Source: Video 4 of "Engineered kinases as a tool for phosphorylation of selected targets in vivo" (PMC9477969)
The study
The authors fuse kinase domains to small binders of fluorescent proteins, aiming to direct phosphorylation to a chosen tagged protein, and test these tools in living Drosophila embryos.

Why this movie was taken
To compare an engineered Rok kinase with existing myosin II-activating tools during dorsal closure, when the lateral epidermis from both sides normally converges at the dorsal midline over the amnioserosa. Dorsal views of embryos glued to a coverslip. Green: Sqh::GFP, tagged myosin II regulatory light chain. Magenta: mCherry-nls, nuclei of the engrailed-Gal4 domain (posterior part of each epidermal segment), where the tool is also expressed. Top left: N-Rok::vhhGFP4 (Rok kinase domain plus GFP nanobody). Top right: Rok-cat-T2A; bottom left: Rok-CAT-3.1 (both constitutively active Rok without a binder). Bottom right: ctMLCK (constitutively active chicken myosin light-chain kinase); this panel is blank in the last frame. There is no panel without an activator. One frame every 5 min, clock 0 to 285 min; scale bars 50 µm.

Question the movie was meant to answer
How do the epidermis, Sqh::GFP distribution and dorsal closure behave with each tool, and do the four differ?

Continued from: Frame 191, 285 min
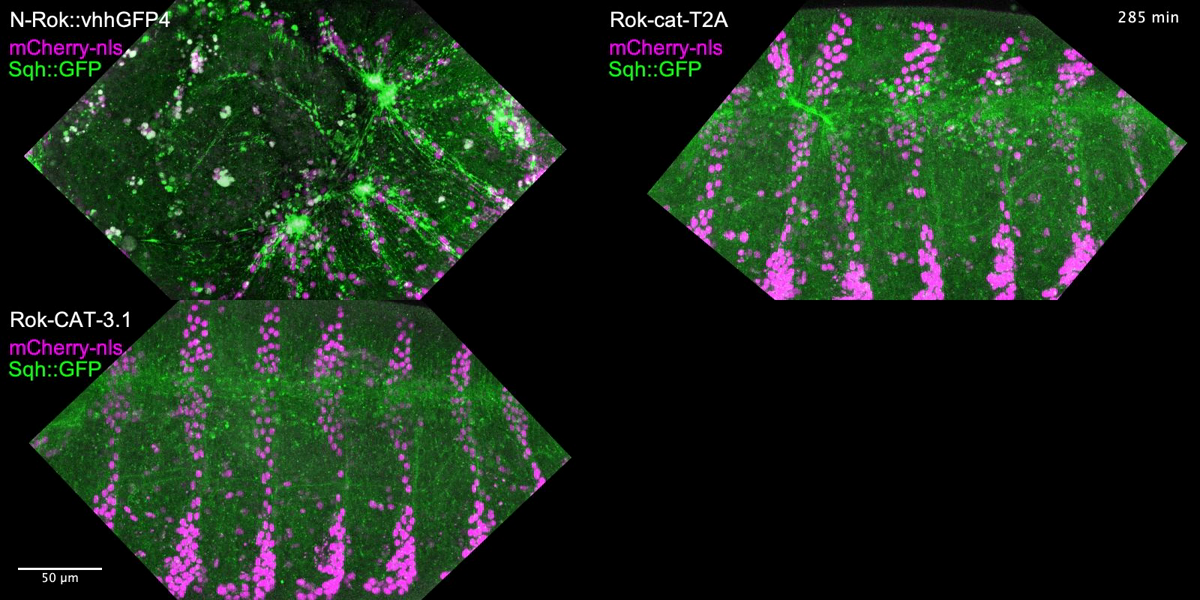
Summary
Dorsal closure draws two epidermal sheets over the amnioserosa. In other work, amnioserosa contraction, a leading-edge actomyosin cable and canthus zippering share this task (PMC3997421). The untethered Rok embryos start with fine Sqh::GFP cables and orderly engrailed stripes. Their flanks converge, Sqh::GFP-rich seams extend from the canthi by 110-150 min, and both gaps close around 195-205 min. The Rok-CAT-3.1 seam then fades.

With N-Rok::vhhGFP4, engrailed cells are already disordered at 0 min and gather around star-shaped Sqh::GFP foci by 75 min, probably through excess contraction. The flanks converge at 110-150 min without forming a seam, then slow. Amnioserosa apices become unequal and ringed by Sqh::GFP, and the sheet tears from about 180 to 205 min. The anterior flanks recoil from about 195 min, facing foci moving apart by more than half until they reach the edge of view by about 240-245 min; posterior cords fail by 285 min, and the gap stays open.

The ctMLCK epidermis converges fastest early, nearly stalls by 185 min as its cable breaks into compact Sqh::GFP clumps, and is still open when last seen at 210 min.

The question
Partly. N-Rok::vhhGFP4 clearly differs: engrailed cells cluster around intense Sqh::GFP foci (75 min), the amnioserosa reorganises and tears (165-215 min), and closure fails (285 min). Rok-cat-T2A and Rok-CAT-3.1 keep their stripes and cables (75 min) and close (215 min), apart from a pinched streak in Rok-cat-T2A. ctMLCK keeps its stripes, but its cable fragments and its gap stays open (185-210 min); blur and the early end leave its outcome unknown.

This movie alone cannot attribute the difference to tethering: it has single embryos, unknown tool levels and no phosphorylation readout. The study's companion movies help. Embryos without an activator, with kinase-dead N-Rok::vhhGFP4 or with binder-less N-Rok::HA keep ordered stripes and close, and N-Rok::vhhGFP4 makes no foci where Sqh carries mCherry instead of GFP. Active kinase that can bind its target therefore seems needed for the foci. Rok recruited to tagged Sqh by light likewise causes phospho-Sqh-rich foci, cable invaginations, delay and sometimes failed closure (PMC12135000). Tearing is not inevitable: a companion N-Rok::vhhGFP4 embryo brings its flanks together over most of the field by 230-300 min, with puckered stripes around its foci.

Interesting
1. The amnioserosa tears although the tool is aimed at the epidermis. Uneven pulling is my leading explanation, with moderate confidence: contraction imposed on lateral epidermis holds back the leading edge in other work (PMC9148979), and here the flanks recoil once the sheet opens. But a few large mCherry nuclei lie over the amnioserosa at 0-75 min, in the other tool embryos and the companion control too, so direct action there is possible. A membrane marker in Gal4-positive cells, laser cuts beside foci and strictly epidermal expression would separate direct from mechanical effects.

2. Two foci along one flank nearly merge by 285 min, dragging fanned nuclei with them. Contractility may be redirected along the margin once opposing tissue fails. The movement is clear, its cause uncertain. Ablating tissue between the foci and measuring recoil would test this.

3. The Rok-cat-T2A anterior streak persists at 285 min, about 80 min after closure, where neighbouring stripes pinch together; in the companion activator-free embryo the seam has largely faded within about 30 min. It could reflect lingering Rok-driven contraction or puckering or misalignment at closure; confidence is low. Replicates with activator-free siblings and phospho-Sqh staining would help decide.

